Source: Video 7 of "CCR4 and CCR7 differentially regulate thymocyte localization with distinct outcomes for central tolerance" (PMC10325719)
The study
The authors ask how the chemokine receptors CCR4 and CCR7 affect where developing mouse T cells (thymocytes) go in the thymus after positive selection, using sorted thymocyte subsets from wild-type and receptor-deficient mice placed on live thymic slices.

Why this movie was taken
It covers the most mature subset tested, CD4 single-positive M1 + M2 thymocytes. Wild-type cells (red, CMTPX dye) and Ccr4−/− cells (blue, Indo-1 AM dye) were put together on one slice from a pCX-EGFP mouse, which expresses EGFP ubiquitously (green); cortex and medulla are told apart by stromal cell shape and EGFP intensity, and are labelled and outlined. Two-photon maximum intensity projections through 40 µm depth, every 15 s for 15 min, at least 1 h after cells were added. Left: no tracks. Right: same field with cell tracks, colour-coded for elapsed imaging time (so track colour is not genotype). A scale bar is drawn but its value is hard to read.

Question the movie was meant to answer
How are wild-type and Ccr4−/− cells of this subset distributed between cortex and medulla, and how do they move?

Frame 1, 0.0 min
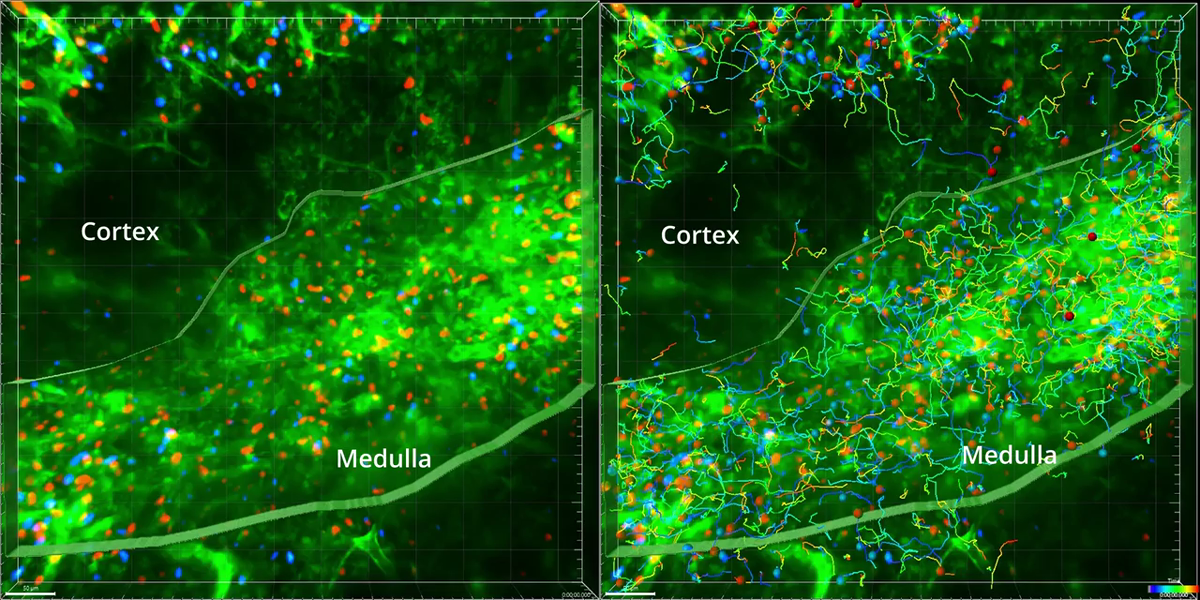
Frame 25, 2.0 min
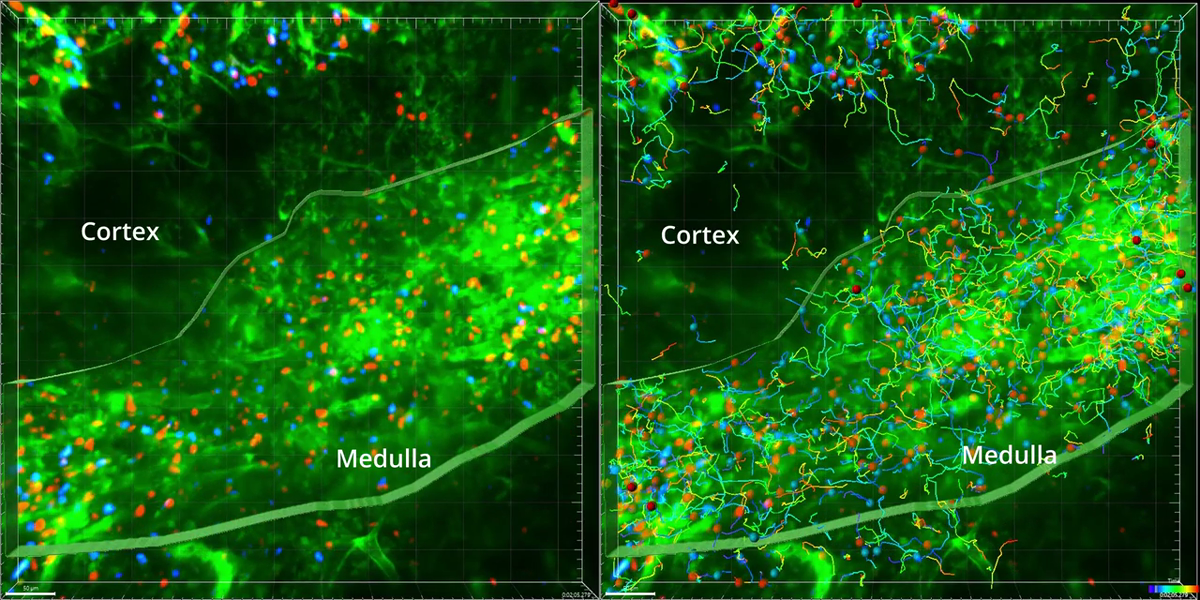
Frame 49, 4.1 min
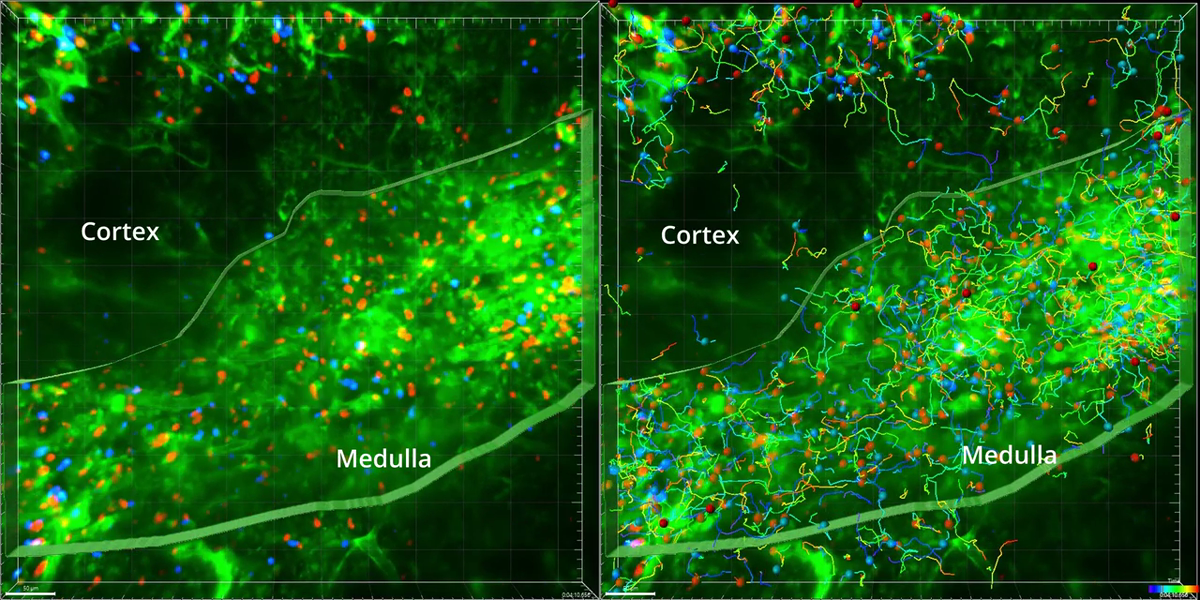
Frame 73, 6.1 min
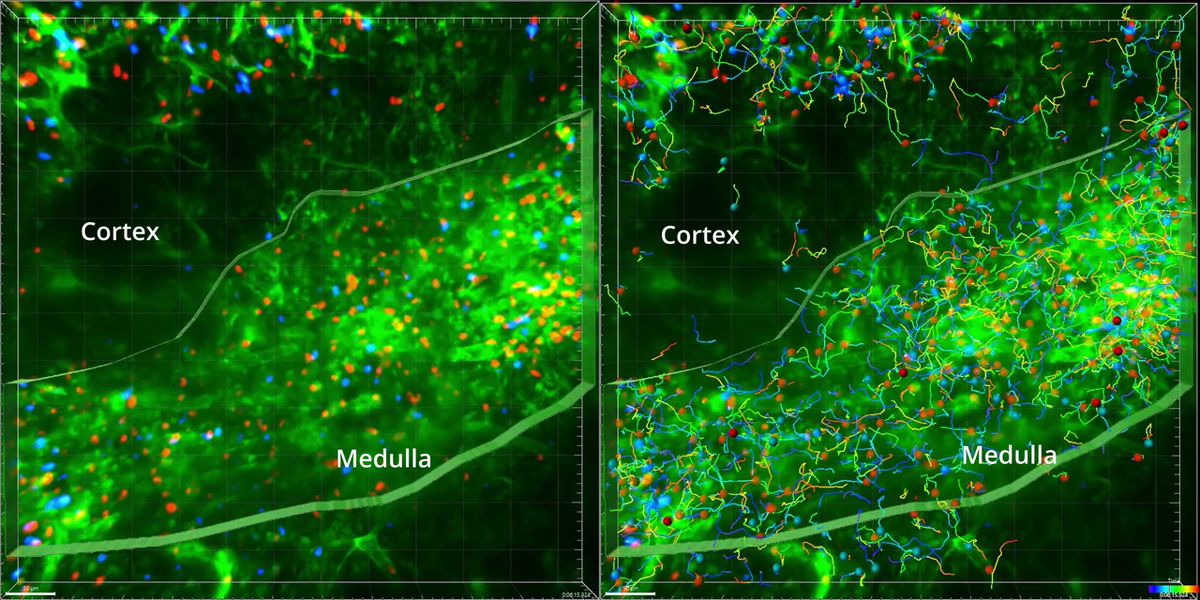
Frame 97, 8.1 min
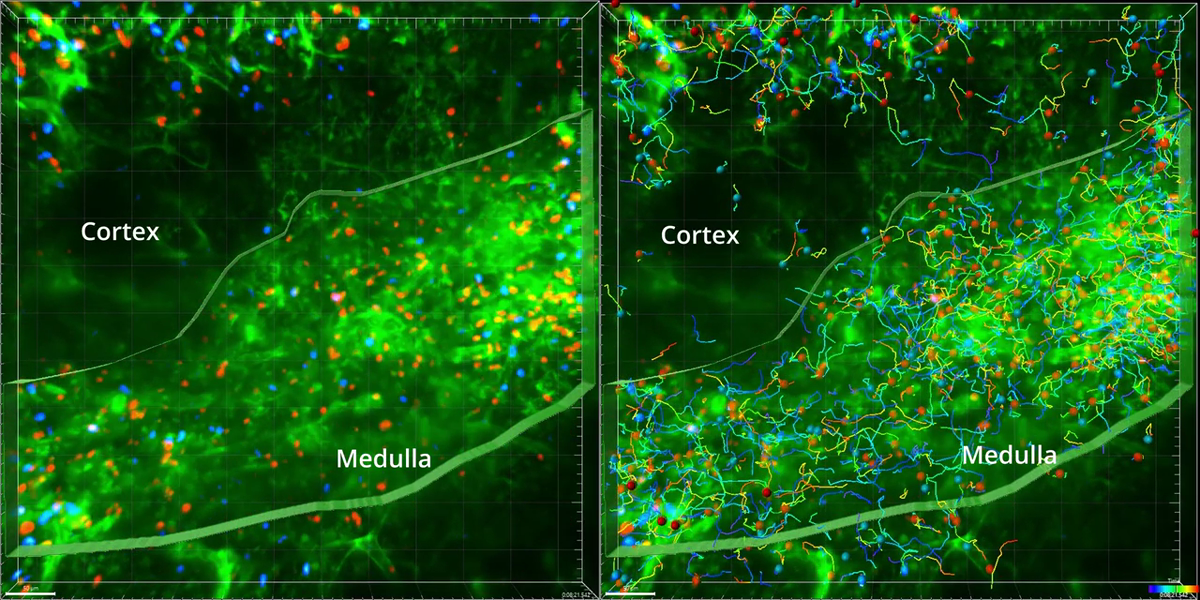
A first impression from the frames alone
A fixed hotspot is occupied in nearly every sampled frame while its occupants change genotype and arrangement. The earlier notes described separate clusters, but across the contact sheets they fall on nearly the same spot. A saturated, dual-dye signal sits there at 0-0.8 min. A row of Indo-1-labelled Ccr4−/− cells lies there around 2 min, and a tight group of about four wild-type cells at 3-4 min. A mixed row follows at 5-7 min, a short file of wild-type cells at 7-8 min and a mixed pair at 9-10 min. Wild-type signal remains beside the process until the end. Repeated occupancy with turnover suggests that the site, not any one cell, is attracting or slowing thymocytes of both genotypes. From other work, a dendritic cell or a chemokine-presenting stromal cell could do this; that is inference here, because EGFP is ubiquitous and does not name the cell. Chance occupancy in a crowded medulla and overlap through 40 µm are the main alternatives.

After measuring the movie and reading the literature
Thymus hotspot is mostly one lingering cell
A spot in a thymus slice that seemed to keep attracting different T cells is best read as one wild-type cell (or two neighbours that swapped) lingering there for 15 minutes while others pass through a crowded area, although brief holding of a few neighbours cannot be ruled out.

Mature CD4 thymocytes patrol the medulla, moving about 10 µm a minute and touching many presenting cells. A place where cells of both genotypes keep gathering might mark a cell that holds them.

First, the limits. The projection hides depth, EGFP is in every cell and no calcium ratio is available, so a cause cannot be tested here. Some measurements lean towards the first reader: without the long-term occupant, seven visitors made longer stays against 3.2 expected (p=0.027 at one radius, not at others), and Ccr4−/− cells spent about twice the expected time (p 0.017-0.14). These are uncorrected, at one site picked because it looked busy.

The place is real. A labelled cell lies within 12 µm at 60 of 60 time points, and its mean count beats 99% of similar sites. Its company changes: a red cell overlapped by blue ones, then a wild-type group at 3-4 min, mixed groups at about 6 and 8-10 min, then wild-type alone.

Stills could not show that one cell may account for the constancy. A single wild-type track stays within about 10 µm for 60 of 60 time points, changing shape and shuffling. It survives 39 of 60 tracking settings; the strictest step limit breaks it in 12 of 12, near 7 min, where it merges with a second lingering wild-type cell. So the occupant may be one cell or two neighbours that swapped.

Does the site hold others? Total visitors, visitor tracks and occupancy without the resident are within chance (p 0.22-0.29), and wild-type visitors are slightly fewer than expected. Visitors do not slow or turn inward. Injected visitors show that about four extra two-minute stays would be caught by the totals, but two would be missed. Weak retention therefore stays possible; attraction of both genotypes is not supported.

Compact long-lived tracks occur in this medulla (5-14 by setting) and in Videos 5, 6 and 8. Occupancy in Videos 7 and 5 is patchier than shifted tracks predict, unexplained.

I put 0.7 on a lingering cell with passing neighbours. Figures 4 and 5, their supplements and the passages read contain no site-level analysis. Slow confined thymocytes and aggregates near presenting cells are already described (PMC6525199; PMC3660248). Nothing new in principle remains. The practical lesson is to remove long-lived residents before calling a crowded spot a hotspot.

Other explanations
1. A presenting or chemokine-bearing cell holds the resident and a few neighbours: 0.2. For: mixed group touching the resident at t32-42; extra long stays and blue time; aggregates known elsewhere. Against: no slowing, no inward drift, no excess wild-type visitors; the second lingering cell had fewer visitors than expected (0.42 against 0.95).
2. Complete replacement of occupants, as the first reader wrote: 0.08. For: the track breaks at 5 px steps (12 of 12 settings) and five ambiguous links. Against: 39 of 48 settings at 7 px or more keep it whole.
3. Overlay or debris: 0.02. The cell changes shape and moves 1.6 px per step.
Depth overlap contributes under every reading: the white t0-2 spot separates into red and blue cells by t3-6. Its share is not measurable.

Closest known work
PMC6525199 (opened, passages) is nearest: same slice system, two-photon through 40 µm. Activated CD4SP thymocytes slow, become tortuous and form aggregates with dendritic cells or AIRE+ mTECs contributing roughly equally; rare slow activated cells occur on wild-type slices; velocity alone cannot identify responding cells. Same: slow confined thymocytes and groups. Differs: antigen-specific cells, calcium, labelled APCs.
PMC3660248 (opened, passages): migratory arrest on negative-selecting ligand, and it describes an earlier study of confined medullary migration with serial dendritic-cell contacts. PMC6525199 lists a Le Borgne 2009 paper on this topic, which I did not open.
PMC4528182 (one passage, reference list only): not informative.
PMC6053179 (abstract opening only): CD4 thymocytes scan medullary APCs.
Left as new: no principle; one unexplained local excess of Ccr4−/− time at one site.

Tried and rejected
Complete turnover: disfavoured, not excluded. Slowing or inward turning: not seen. More visitors in total: not above null, but only about four extra stays would be reliably caught; an earlier control with a looser null seemed more sensitive. Measurements against an all-ordinary medulla: Video 7 has 39 discs occupied in at least 95% of time points (null 26-33), 22 always occupied (null 12-21) and map spread 0.223 (null 0.196-0.221); Video 5 has 21 (null 10-15) and spread 0.293 (null 0.253-0.278). So occupancy is somewhat patchier than shifted tracks, perhaps from tissue structure; untested. The number of compact tracks depends on settings: 14 in the first run, 5-12 on re-running. The authors' drawn tracks are too tangled to read at the site. Limits: projection, dye bleed, merged peaks.

